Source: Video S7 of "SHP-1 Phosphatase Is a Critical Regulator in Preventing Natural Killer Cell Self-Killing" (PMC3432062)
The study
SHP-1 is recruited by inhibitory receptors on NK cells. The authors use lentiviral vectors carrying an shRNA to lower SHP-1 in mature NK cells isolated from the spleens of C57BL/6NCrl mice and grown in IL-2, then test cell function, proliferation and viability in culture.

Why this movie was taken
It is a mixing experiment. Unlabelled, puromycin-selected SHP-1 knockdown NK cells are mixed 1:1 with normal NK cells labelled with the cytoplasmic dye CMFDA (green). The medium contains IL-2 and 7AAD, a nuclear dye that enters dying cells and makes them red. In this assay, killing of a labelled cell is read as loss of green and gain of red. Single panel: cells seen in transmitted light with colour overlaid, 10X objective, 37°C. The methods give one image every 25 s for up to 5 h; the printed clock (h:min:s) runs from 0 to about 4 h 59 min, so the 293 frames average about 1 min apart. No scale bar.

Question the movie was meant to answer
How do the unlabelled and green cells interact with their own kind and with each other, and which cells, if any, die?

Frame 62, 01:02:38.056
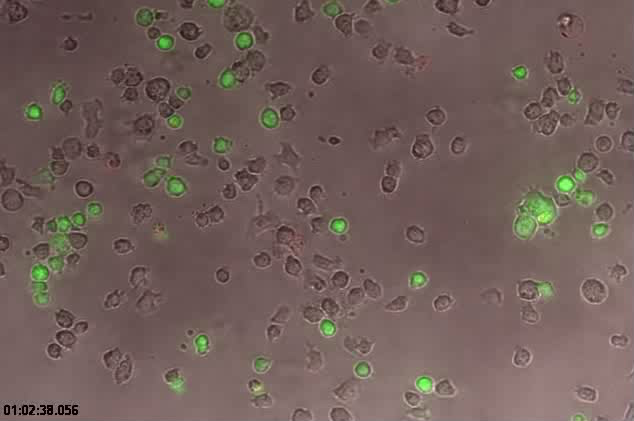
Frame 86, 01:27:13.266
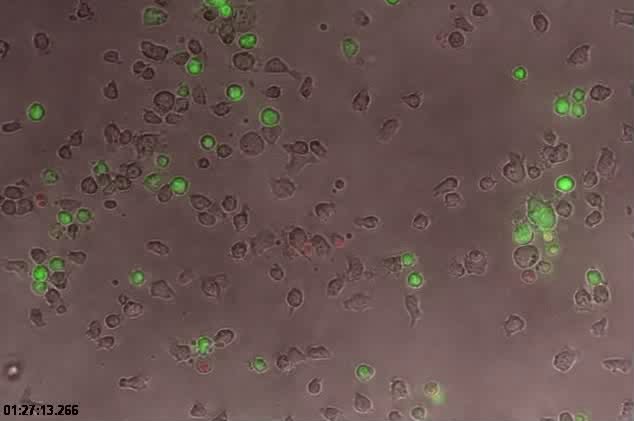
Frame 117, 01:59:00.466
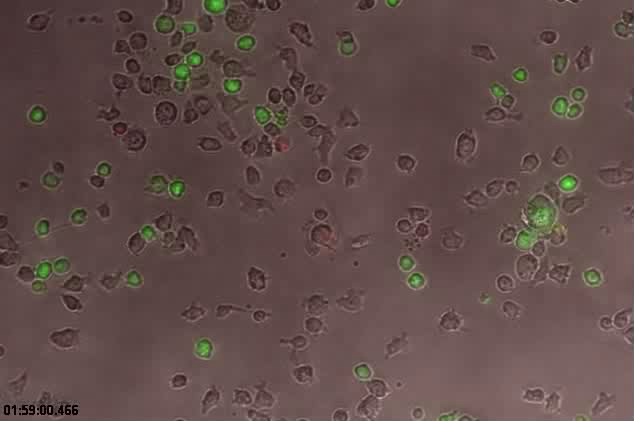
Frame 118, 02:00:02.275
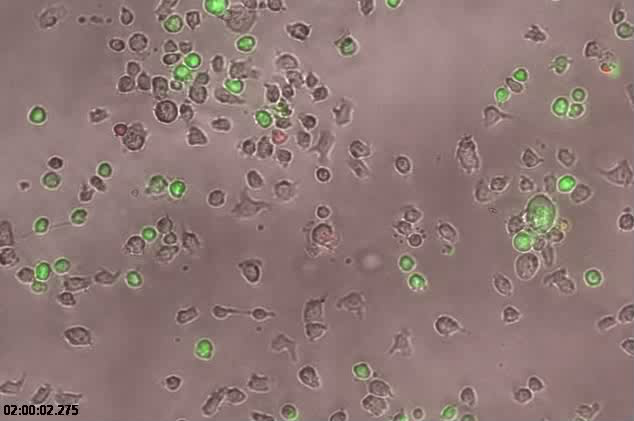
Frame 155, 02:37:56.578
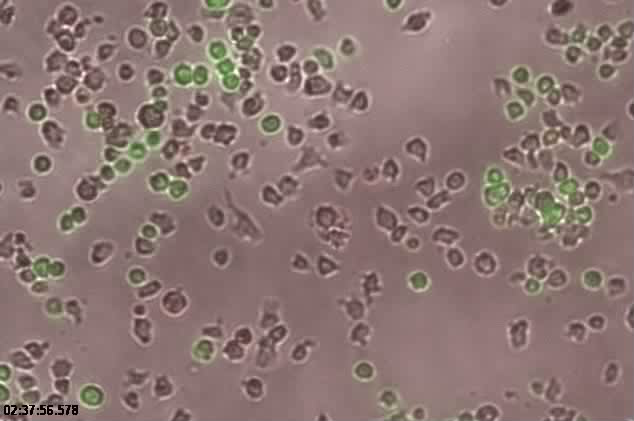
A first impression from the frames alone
A flat, star-shaped unlabelled cell holds one spot for about 3.5 h and is never visibly killed. Seen: a thin, low-contrast cell with several pointed processes is at nearly the same place in almost every sampled image from about 1 h to 4 h 27 min, changing its arms while NK cells stream past. Unlabelled cells touch it repeatedly (clearly near frame 192), and a labelled cell touches it near frame 217, yet it shows no 7AAD. It is no longer recognisable from about frame 267. The notes do not describe it. Established: IL-2-activated NK cells can spread on plastic, and spleen cultures can carry over dendritic cells or macrophages. Inference: it is either an unusually spread, sessile knockdown NK cell or a contaminating dendritic or macrophage-like cell. If the latter, a second cell type could be clearing corpses or stimulating its neighbours, and not every unlabelled cell can be counted as a knockdown NK cell.

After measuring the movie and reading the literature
Flat star-shaped cell persists among NK cells
One thin, star-shaped, unlabelled cell stayed near one spot for about three and a half hours in a natural killer cell culture and was touched many times without visibly taking up the death dye, but what kind of cell it is, and whether it was spared more than its neighbours, cannot be told from the movie.

First, what could not be tested: the identity of this cell (no marker), and whether it is spared from killing (survival of other contacted cells was not counted). My automatic comparison also failed to show that it moves less than its neighbours over several minutes: about 1.0 against a median 1.06 pixels per minute, in a set biased to slow cells.

What is seen is real. In the mixing movie, above a cluster of dead material, lies one thin, unlabelled cell with three to six changing arms. I followed it by eye in every frame from 57 to 263 (about 0:57 to 4:28) without a swap. It shifts about 21 pixels in the first 40 minutes, then its hand-marked positions stay within a 17 x 23 pixel box for 2.8 hours. At frames 101-105 it nearly rounds up and spreads again, so it is alive. Red signal over it peaks at 2.4 units, against 4.3, 6.9 and 9.6 over three visibly red cells in one frame; faint staining is not excluded. Unlabelled cells touch it many times, labelled cells a few. Round cells cover it from frame 264, and after about 273 it cannot be told apart, so its fate is unknown.

It is not unique. A second multi-armed cell in the same field moves about. Of five other movies opened, one (S6, knockdown only) has a star-shaped fixed cell, which another cell climbs over and leaves; three of five (S6, shEGFP control S5, mock S4) have some flat fixed cell. The S5 cell is squarer, looked larger at first and shrunken at the end, so one control cell shows only that a fixed flat cell can occur without SHP-1 loss, not that the star form does.

I slightly favour an adherent IL-2-activated NK cell (about 50%) over a carried-over dendritic, macrophage-like or stromal cell (about 45%). Plastic-adherent human NK cells with protrusions are known (PMC13021156), and long arrest is common in IL-2-activated human NK cells (PMC3945532). The spleen source, the low-NK1.1 tail in Figure S3 and fried-egg cells in the mock movie keep the rival alive. I saw no engulfment, so corpse clearance is unsupported.

The passages read do not describe such cells, though this one is printed unmarked in Figure 6C. What remains is a caution: 'unlabelled' in this assay is not proof of 'knockdown NK cell'.

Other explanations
(1) Carried-over dendritic/macrophage-like or stromal cell, about 45%. For: star shape, long confinement, spleen source with negative selection; low-NK1.1 tail in Fig S3, possibly larger in the knockdown, though line shades are hard to separate; fried-egg cells in mock S4. Against: small, no visible vacuoles; puromycin should deplete unselected cells (inference). Corpse clearing: no engulfment seen, not tested beyond this cell.
(2) Unlabelled normal NK cell that lost CMFDA, about 4%: a similar form in unmixed S6 (1 cell) makes it unnecessary.
(3) Different cells through one spot, ~1%: checks.
(4) Dead ghost: unlikely; arms remodel and red is not visible.
(5) Focus artefact: explains only why the cell becomes obvious at 56-57.
(6) SHP-1 loss promotes the spreading: not tested. One control cell (S5) shows a fixed flat cell can occur without it, but it was not star-shaped, so an effect on the star form is open.

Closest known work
Nearest opened: PMC13021156 (passages): human NK cells adhere to plastic within 5 h of IL-2, with varied shapes and membrane protrusions, and detach by 24 h. Same: IL-2, adherent, protrusions. Differs: human, freshly primed, not single-cell tracked. Left as new: only one mouse cell followed for 3.5 h in a knockdown/normal mix.
PMC3945532 (passages): IL-2-activated human NK cells average 71% of time in migration arrest; 38% spend 90-100% of the assay arrested. Same: long arrest is ordinary. Differs: human, microwells, no anchored star-shaped cell in the passages read.
Abstracts only: PMC1977745 (adherent LAK cells); PMC2747012 and PMC4791770 (killer dendritic/pre-mNK cells).
PMC3432062: source, opened.

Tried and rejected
Identity swap (frame-by-frame montage). Drift and duplicate frames. Dead ghost (red test with three positive-control cells, weakest 4.3). Automatic tracking to prove it is more sessile than neighbours: did not show this; short-term speeds are similar and linking fragments. Death as the reason for disappearance: not seen. Corpse clearance: no engulfment seen. Rounding at ~254-267 in S5 and S6, possibly S7: too few cells, culture decline is simpler; not claimed. Not possible here: marker staining, vector reporter, second S7 field.

